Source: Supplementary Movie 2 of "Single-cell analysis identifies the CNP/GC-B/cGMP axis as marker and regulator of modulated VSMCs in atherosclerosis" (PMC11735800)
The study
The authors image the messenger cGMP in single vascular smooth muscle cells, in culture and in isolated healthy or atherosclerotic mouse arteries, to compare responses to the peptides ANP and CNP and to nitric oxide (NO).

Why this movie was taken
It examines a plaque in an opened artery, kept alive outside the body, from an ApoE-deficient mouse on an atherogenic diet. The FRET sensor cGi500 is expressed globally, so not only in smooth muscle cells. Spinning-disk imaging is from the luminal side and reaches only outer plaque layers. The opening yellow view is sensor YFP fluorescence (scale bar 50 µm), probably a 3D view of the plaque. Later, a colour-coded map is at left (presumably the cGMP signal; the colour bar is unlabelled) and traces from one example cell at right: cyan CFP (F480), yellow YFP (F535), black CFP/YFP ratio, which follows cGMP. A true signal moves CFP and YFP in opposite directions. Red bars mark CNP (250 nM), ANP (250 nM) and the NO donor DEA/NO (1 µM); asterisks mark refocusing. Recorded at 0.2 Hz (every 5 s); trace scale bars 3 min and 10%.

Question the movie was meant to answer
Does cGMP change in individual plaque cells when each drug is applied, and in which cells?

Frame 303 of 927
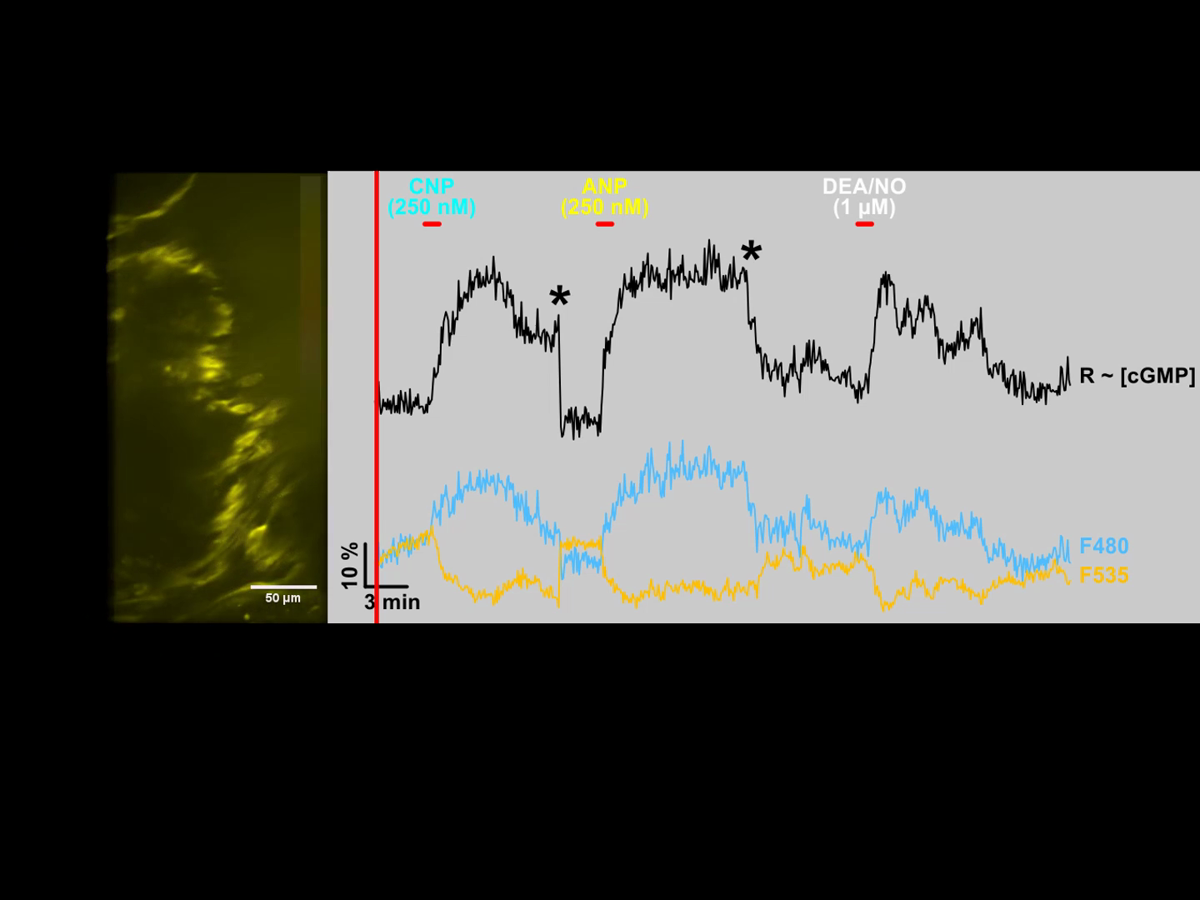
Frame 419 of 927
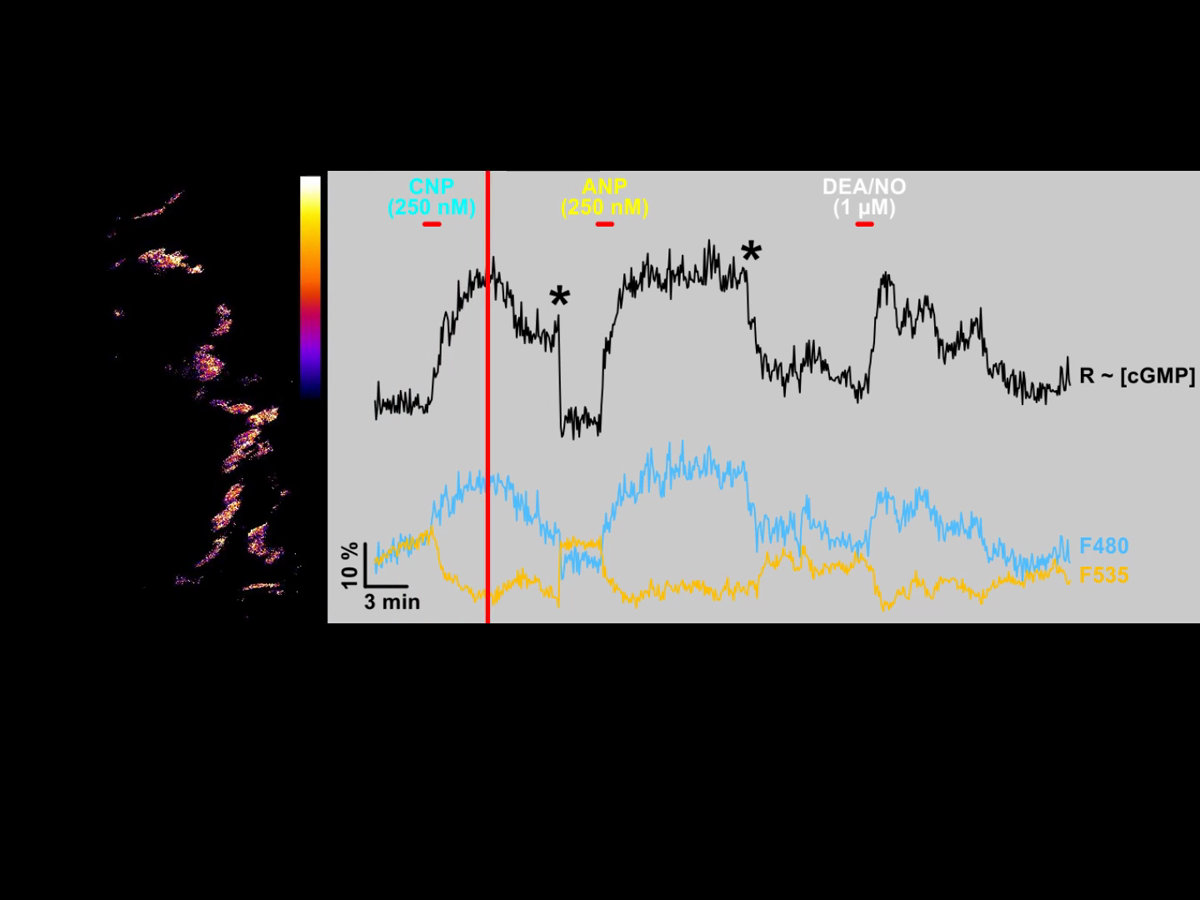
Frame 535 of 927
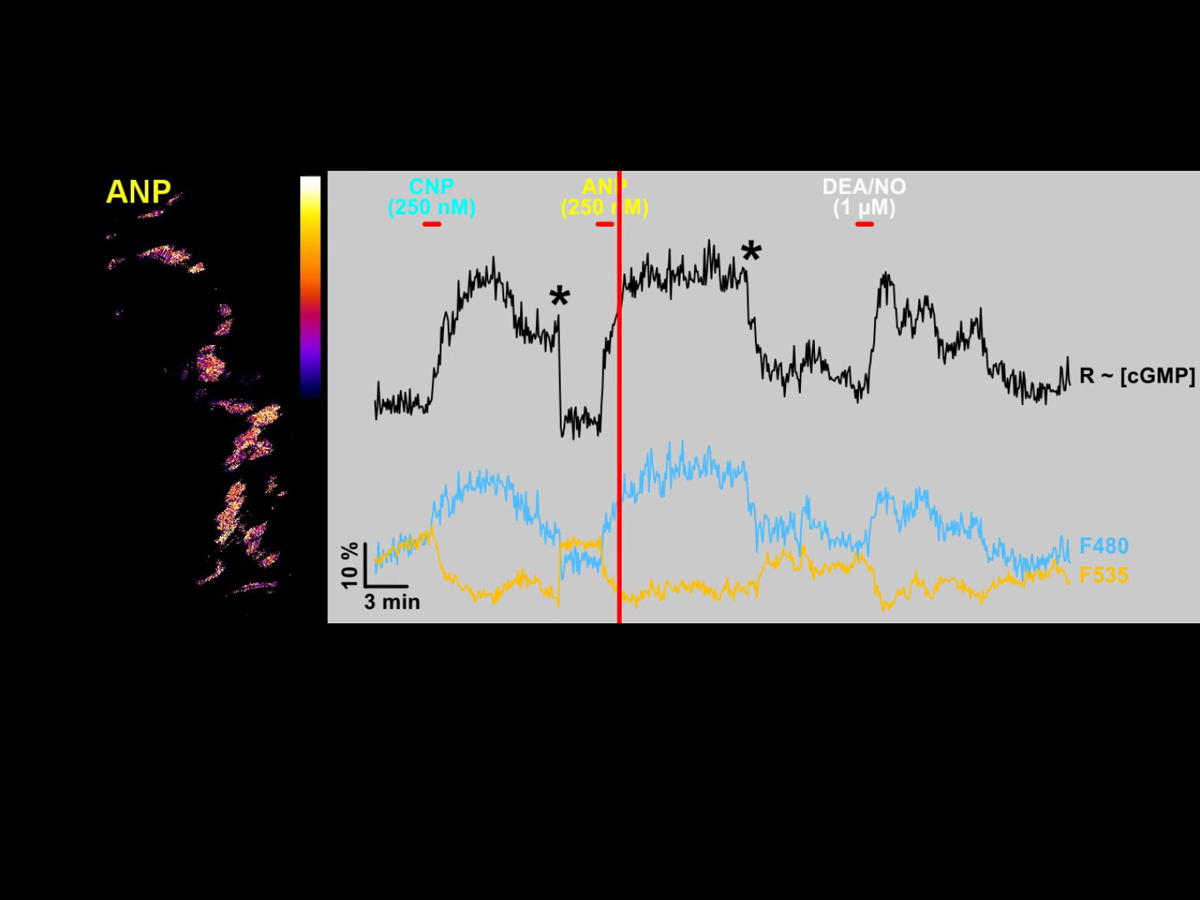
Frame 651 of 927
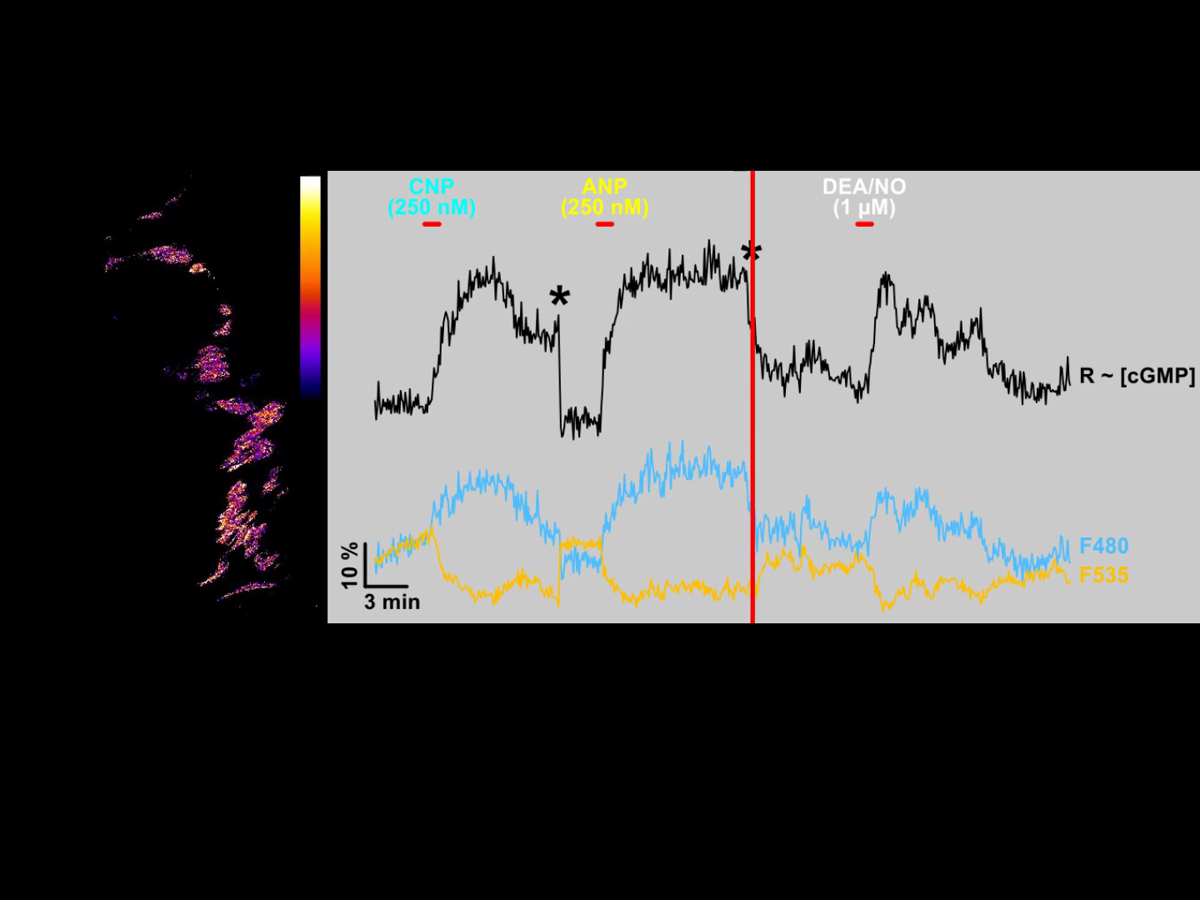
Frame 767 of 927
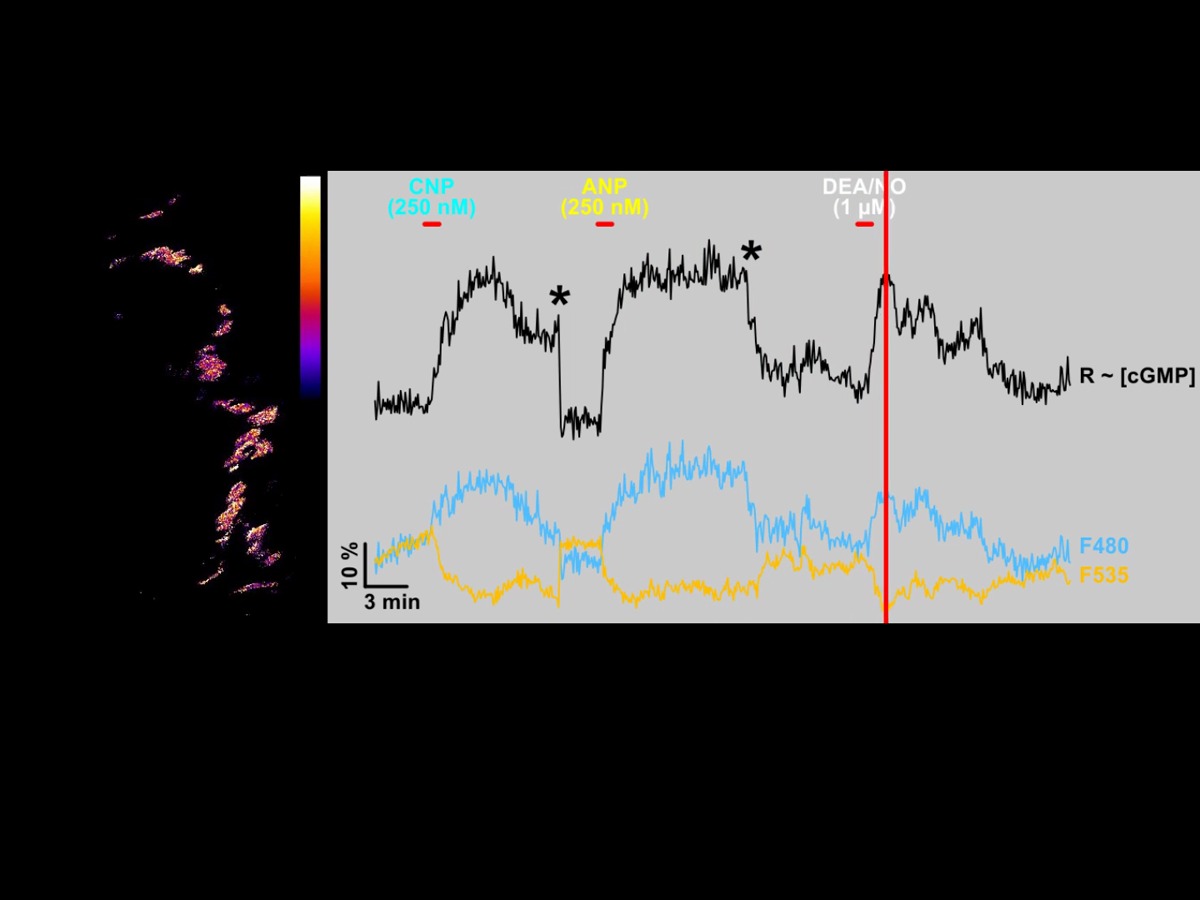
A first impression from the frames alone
Candidate CNP-selective plaque cell: it warms with CNP but stays cool during early ANP and NO. This small profile is cool before CNP (344), turns warm during the CNP response (397-477) and is low again after refocusing (503). In early ANP (530-556) it stays low while the row, clump and strand are clearly raised. It warms only patchily late in the ANP phase (583-635) and is low at the NO peak (767). The notes say most structures respond to all three drugs and do not describe this cell. It may carry GC-B with little GC-A or soluble cyclase, as a modulated smooth muscle cell or another cell type might. It covers few pixels and sits at the edge of the focal plane, so noise or loss of the cell after refocusing is a serious alternative.

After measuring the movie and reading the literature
CNP-only plaque cell not shown; focus loss confounds
One small cell in a mouse artery plaque looks as if it responds only to the peptide CNP, but it dimmed and cooled at a refocusing step before ANP was given, still warmed somewhat in ANP, and left the mapped area around the NO test, so the movie cannot tell selectivity from loss of focus.

What the claim needs: separate CFP and YFP traces for this cell, an ANP test without a focus change, and an evaluable NO test. The first was not available. The movie provides neither of the others. So the movie cannot settle whether this cell is selective for CNP.

Healthy arterial smooth muscle makes cGMP in response to ANP and NO; modulated plaque cells gain the CNP receptor GC-B. The proposed example is one small profile at the left edge of the map (n = 1). It is real: it overlies a YFP-bright spot and appears to be outlined in Fig. 5c. It warms with CNP by all four colour measures.

The trouble starts at the first refocus. With no drug, hue falls by 0.115±0.013 to below baseline, and coloured pixels drop to 33 from 98 at baseline. From that lowered level, ANP still raises hue and peak brightness, early and late; green fraction rises only late, and the decoded colour-bar value does not rise clearly. 'No ANP response' is therefore not what the pixels show. 'Weaker ANP than CNP' is possible: early ANP is below CNP by green fraction and peak brightness, unclear by the decoded value and equal by hue.

Is the weakness a focus effect? Two results disagree. Dim regions as a group look alike: 4 of 6 separate dim windows that warmed with CNP had a weak early ANP green change, against 1 of 67 bright windows. But when I dimmed and thinned 17 bright responder windows to this spot's level, 0 of 340 trials became so weak. Loss of brightness and pixels is thus not enough. Real defocus and background mixing were not modelled. I still favour a focus and masking effect, at about 55%, because of the refocus step, but a cell that favours CNP remains at about 25%.

NO cannot be judged. About 20 pixels remain before frame 767, and the left strip then empties while the tissue stays put.

As a control, hue separated the two labelled cells of Supplementary Movie 1: the CNP-preferring cell rose from about 0.43 to 0.59 with CNP and stayed flat at the first ANP dose. Those cells are bright, so sensitivity in a dim profile is unproven.

The nearest paper is the source itself. It reports that about 8% of plaque regions answer CNP but not ANP, and warns that focus drift shifts ex vivo ratios. If real, this cell would be one more of that class. Receptor content and cell type are untested.

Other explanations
1. A cell that genuinely favours CNP, with a weaker ANP response (about 25%; a strictly CNP-only cell that is also silent to NO is the smaller part). For: early ANP below CNP by 2 of 4 measures; dimming simulation 0 of 340; such regions are reported in plaque. Against: ANP warming is detected, and the refocus falls between the two drugs. Untested: NO, receptors, lineage.
2. A different cell or background occupies the spot after refocus (about 12%). For: pixel loss. Against: the centroid returns within about 2 px of baseline, (24.9, 214.6) to (26.7, 215.0).
3. No cGMP change at all, including the CNP rise, only drift with hot pixels surviving (about 8%). For: coloured pixels fall through CNP and hue drifts up before 371. Against: the ten brightest pixels rise with CNP here (+42), whereas they fall in the four other dim profiles measured (-24 to -48).
Weaker drug access at depth could reduce ANP or NO responses; the authors note depth-dependent concentrations.

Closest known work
Nearest: PMC11735800 (source, opened). Same: plaque regions answering CNP but not ANP (about 8%), and CNP-preferring cultured cells. Differs: class-level, based on raw two-channel traces. Left as new: only which individual cell in this movie, beside triple responders, and its NO silence; neither is established here.
PMC4565626 (opened): cultured smooth muscle cells, CNP preference goes with low contractile markers; no plaque data.
PMC11720613 (opened, passages): rat aortic media against cultured cells, GC-B rises in culture; bulk, not single plaque cells.
PMC6023364 (opened, passages): review; background.

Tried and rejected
My first draft leaned on hue, the only one of four measures in which ANP at least equals CNP; withdrawn after a check.
'Dimness and pixel loss alone make a triple responder look selective': rejected, 0 of 340 simulated trials.
Overlapping window scan (12 of 39 dim, 2 of 249 bright; 1 of 39 and 0 of 249 when hue had to agree): replaced by the non-overlapping one (4 of 6, 1 of 67).
Whole-tissue shift at 767-769: at most 0.2 px.
Cell swap: no positive sign.
Occupancy-matched pixels of bright responders warmed in ANP somewhat more clearly than the spot, which also goes against a pure mask effect.
A bright cell with CNP above ANP by several measures exists too: the small profile after the row (green -0.023, brightest -19, decoded -0.080 for early ANP minus CNP), though its ANP response is strong.
Literature: three searches gave no independent report of CNP-selective single cells in plaque.

